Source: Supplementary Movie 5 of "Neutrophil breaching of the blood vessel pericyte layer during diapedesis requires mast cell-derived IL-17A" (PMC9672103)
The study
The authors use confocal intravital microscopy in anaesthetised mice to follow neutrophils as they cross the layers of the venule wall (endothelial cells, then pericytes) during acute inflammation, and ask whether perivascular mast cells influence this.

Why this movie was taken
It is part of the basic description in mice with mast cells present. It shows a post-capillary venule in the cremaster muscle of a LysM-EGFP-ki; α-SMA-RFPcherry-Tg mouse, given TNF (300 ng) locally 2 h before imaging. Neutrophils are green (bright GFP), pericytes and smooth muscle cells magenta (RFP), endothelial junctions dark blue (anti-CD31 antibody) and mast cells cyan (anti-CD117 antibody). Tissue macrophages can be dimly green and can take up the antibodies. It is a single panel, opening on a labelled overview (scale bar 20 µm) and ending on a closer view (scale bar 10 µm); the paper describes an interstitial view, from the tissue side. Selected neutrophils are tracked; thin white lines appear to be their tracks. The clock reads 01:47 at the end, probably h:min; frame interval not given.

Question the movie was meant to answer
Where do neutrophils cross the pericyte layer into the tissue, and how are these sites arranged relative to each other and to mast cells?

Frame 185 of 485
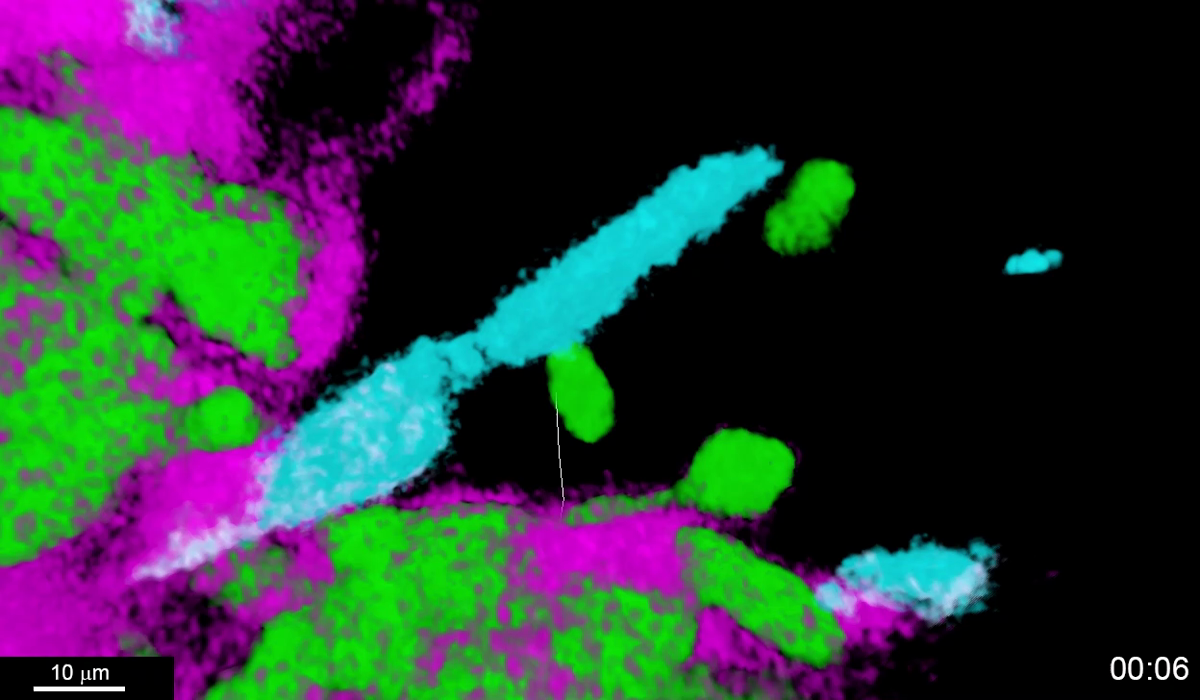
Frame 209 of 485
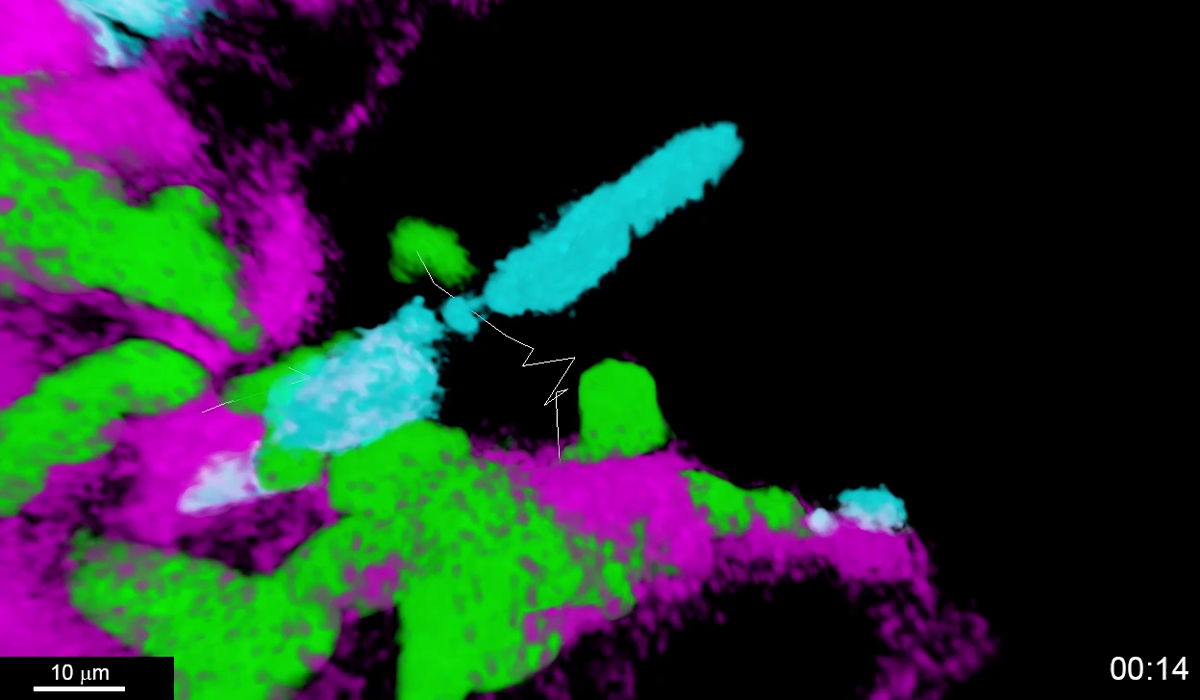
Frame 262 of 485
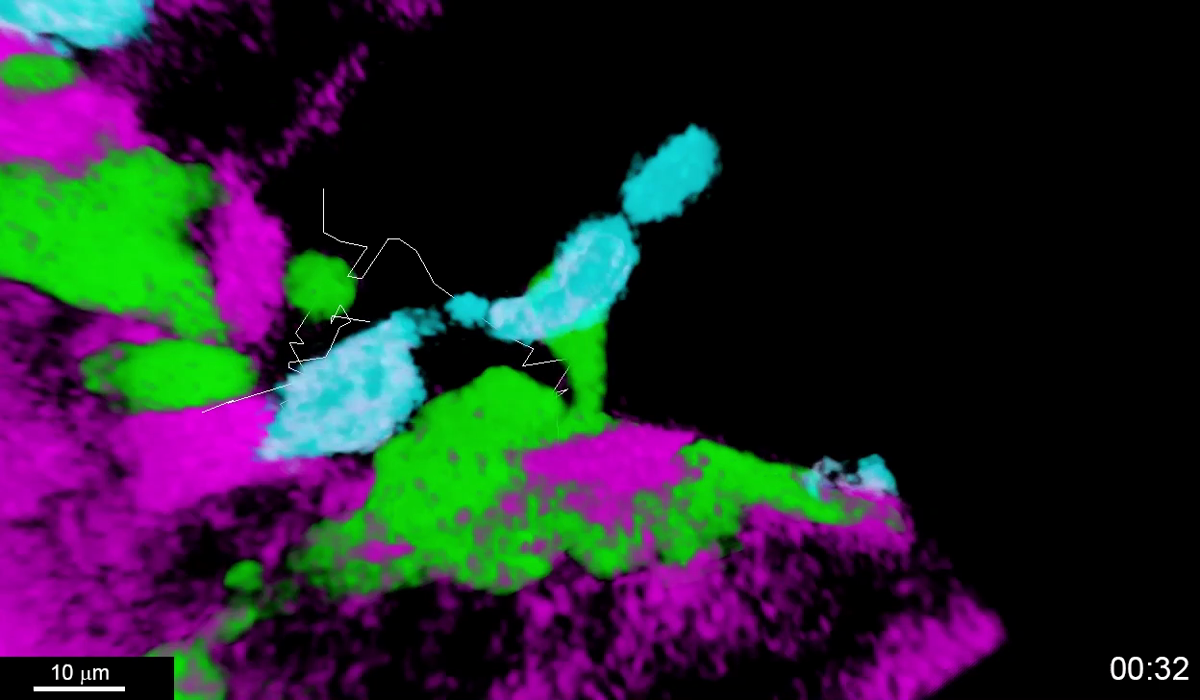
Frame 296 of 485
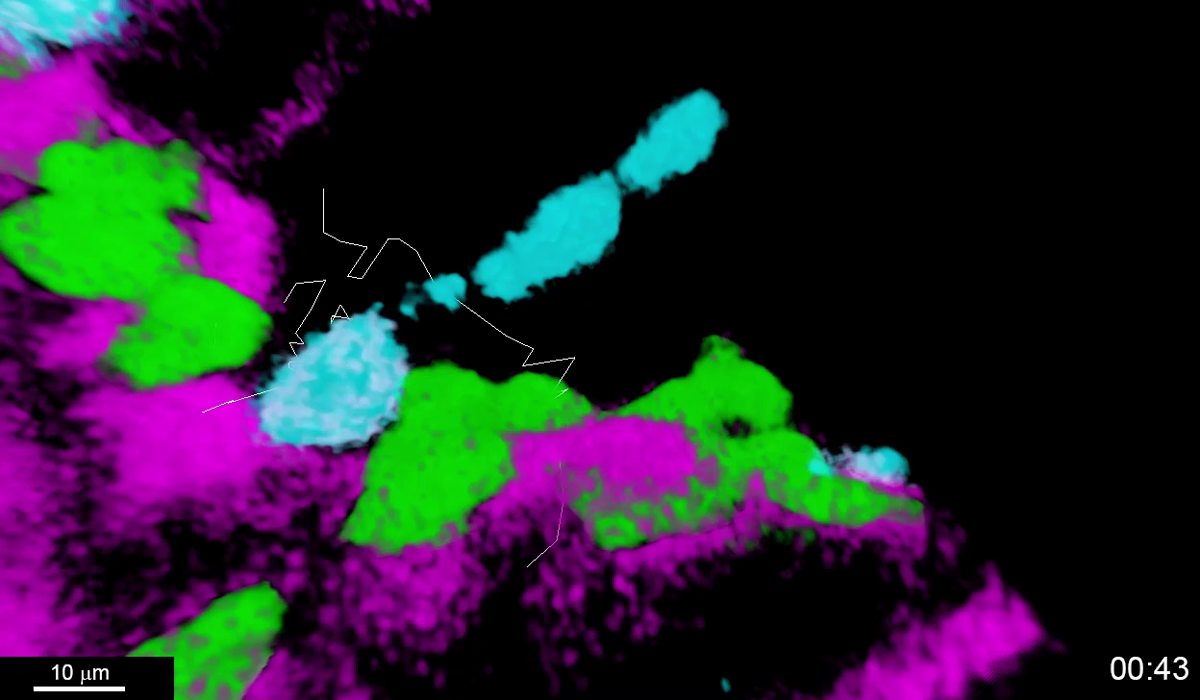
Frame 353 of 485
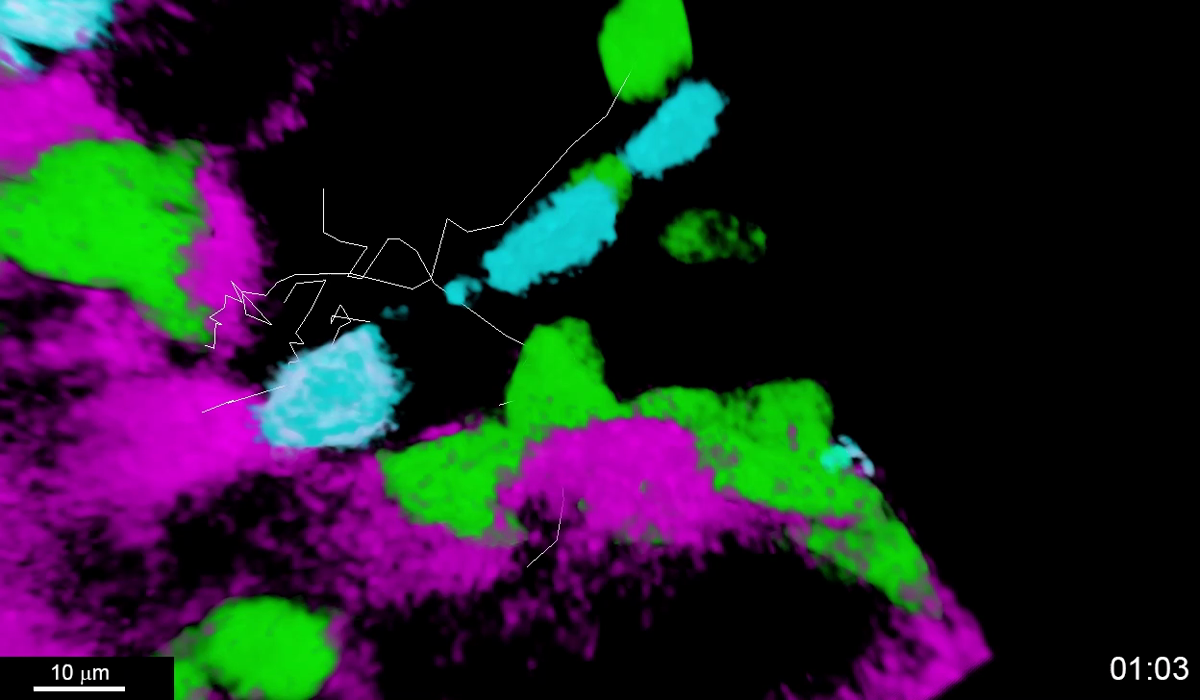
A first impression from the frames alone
One pericyte site is reused by successive neutrophils for about 80 minutes. Seen: track origins and GFP-bright tails or stalks return to nearly the same wall point at 00:06, 00:19–00:32, 01:03–01:11 and 01:25–01:29. There are quiet spells and bursts between them, although many other neutrophils lie along the wall. Known: neutrophils leave through gaps between pericytes. Inference: the site may hold a lasting memory, such as an open gap, deposited chemokine, altered matrix, or priming by earlier cells. The bursts suggest a gate that opens intermittently rather than a simple hole.

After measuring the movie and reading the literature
Neutrophils reuse one exit area near mast cells
In one inflamed vein, several white blood cells leave through the same stretch of wall, under 10 µm long, near a mast cell, which is what the authors made this movie to show; nothing measured here shows a gate that opens and closes, or that this stretch is used more than its neighbours.

Neutrophils leaving an inflamed venule pass endothelial cells and then a pericyte sheath. The first reader saw cells repeatedly leaving by one point of that sheath for about 80 minutes, in bursts, and suggested a remembered or gated exit.

The tests the gate and memory ideas need come first. Three could be run, and none supports them. Cells lay just above the wall at the site in 44 and 56 of 99 time points for its two bins, against 36-52 of 99 in the six neighbouring bins, so the site does not stand out by occupancy. In the supposed pause at 37-60 min the site was occupied in 24 of 24 time points. It is nearly empty only after 82 min, when fewer cells remain in the wall. The 'break' in the red pericyte line cannot be separated from green covering red: beside the site the two signals correlate at -0.96, and at the site red is high late in the movie. Drift-corrected origins, randomised exits and chemokine stains cannot be obtained from a rendered movie in which neutrophils were isolated by isosurface.

What is seen is repeated use of a small area. In 3 of 4 named episodes cells are attached at the wall, by thin tails or as a mass; the fourth rests on a drawn track. Four track starts, read by eye, span 7-9 µm in projection. The wall drifts about 6.6 µm and sideways drift could not be corrected, so one gap and several neighbouring gaps cannot be told apart. One episode may be a cell touching the wall from outside. All this is one site in one vessel.

It is also the declared content of the movie. The title is a 'TPM hotspot in the vicinity of a perivascular MC'. Figure 1i labels eight neutrophils in this sequence; the text says hotspots commonly involve more than three consecutive neutrophils in the same area; Methods define them by at least three cells over 2 h. The paper reports fewer hotspots without mast cells (Fig. 2f) and with anti-IL-17A (Fig. 3j), and ICAM-1/CXCL1 rising towards mast cells (Fig. 5). Those results concern cause; this movie does not test it. Reuse could not be counted in the three other movies opened.

Sequential use of pericyte gaps was known: a 2019 paper describes pericyte-layer hotspots used by successive neutrophils, and a review credits reuse of one gap to Proebstl 2012, which I did not open.

A hotspot with changing cell supply is sufficient, about 75% likely for this site. Facilitation by earlier cells is not excluded but has no support here. I score it low.

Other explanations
1. Several neighbouring exits seen in projection. For: 7-9 µm spread; late base at x 504-546 against 555-608 px earlier. Against: spread is of the order of drift and tracking error; published gaps are 8-50 µm. About 40%; it can be true together with the hotspot. 
2. No special site: cells along the whole crowded wall, with the hand-picked tracks making one point stand out. For: occupancy 44 and 56 of 99 against 36-52 elsewhere; selected cells. Against: tails fixed to the wall in several frames. About 25%. 
3. Intermittent gate. For: the empty late spell. Against: 24 of 24 time points occupied in the supposed quiet spell and fewer cells late. About 3%. 
4. Memory or priming by earlier cells. For: review of Proebstl 2012 says followers crossed faster than leaders. Against: a fixed local cue also predicts reuse; no test here. About 5%. 
5. Recontact from the tissue: the 86-90 min stalks join cells lying on the mast cell, so 1 of the 4 episodes may not be an exit. About 30% for that episode.

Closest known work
Nearest: PMC9672103 (source, opened in passages): same movie and conclusion of consecutive exits in one area. Left over: only the burst/gate/memory idea, which this movie does not support. 
PMC6456621 (opened in passages): 'hotspot II' in basement membrane and pericyte sheath, three neutrophils leaving one site within 5 min after a leading cell, hotspots called 'gates'. Same: reuse by successive cells. Differs: integrins, no mast cells. 
PMC6530229 (review, opened in passages): reports that several leukocytes left through one pericyte gap, gaps 8-50 µm rich in CXCL1/ICAM-1, leading cell slower than followers, citing Proebstl 2012. 
Proebstl et al. 2012 J Exp Med: not opened; the id tried was an unrelated paper. 
PMC3448630 (opened in passages): pericyte gaps and matrix low-expression regions expand, leukocytes contributing; covers the altered-matrix/priming idea.

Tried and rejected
Tests the claim needs: (a) site used more than other wall stretches: run as occupancy per bin, came out against; it detects the known 19-32 min stalks (bin x 550-600 occupied 12-68 min); (b) empty pauses between bursts: run, against; (c) a standing break in red: run, not separable from green covering red (r = -0.96); (d) drift-corrected 3D origins, (e) exits against randomised exits given the gap map, (f) chemokine or matrix stain at the site: cannot be run on a rendered movie of selected cells. 
Rejected methods: x-drift by phase correlation and grid search (disagree); mast cell centroid as drift marker (cyan area shrinks from about 17,000 to 9,500 px); wall-top fit in the first about 6 min; automatic track-origin extraction (picks up pixels inside cells). My first report called 37-60 min merely occupied and the red break uncertain; a check makes both stronger against the claim.

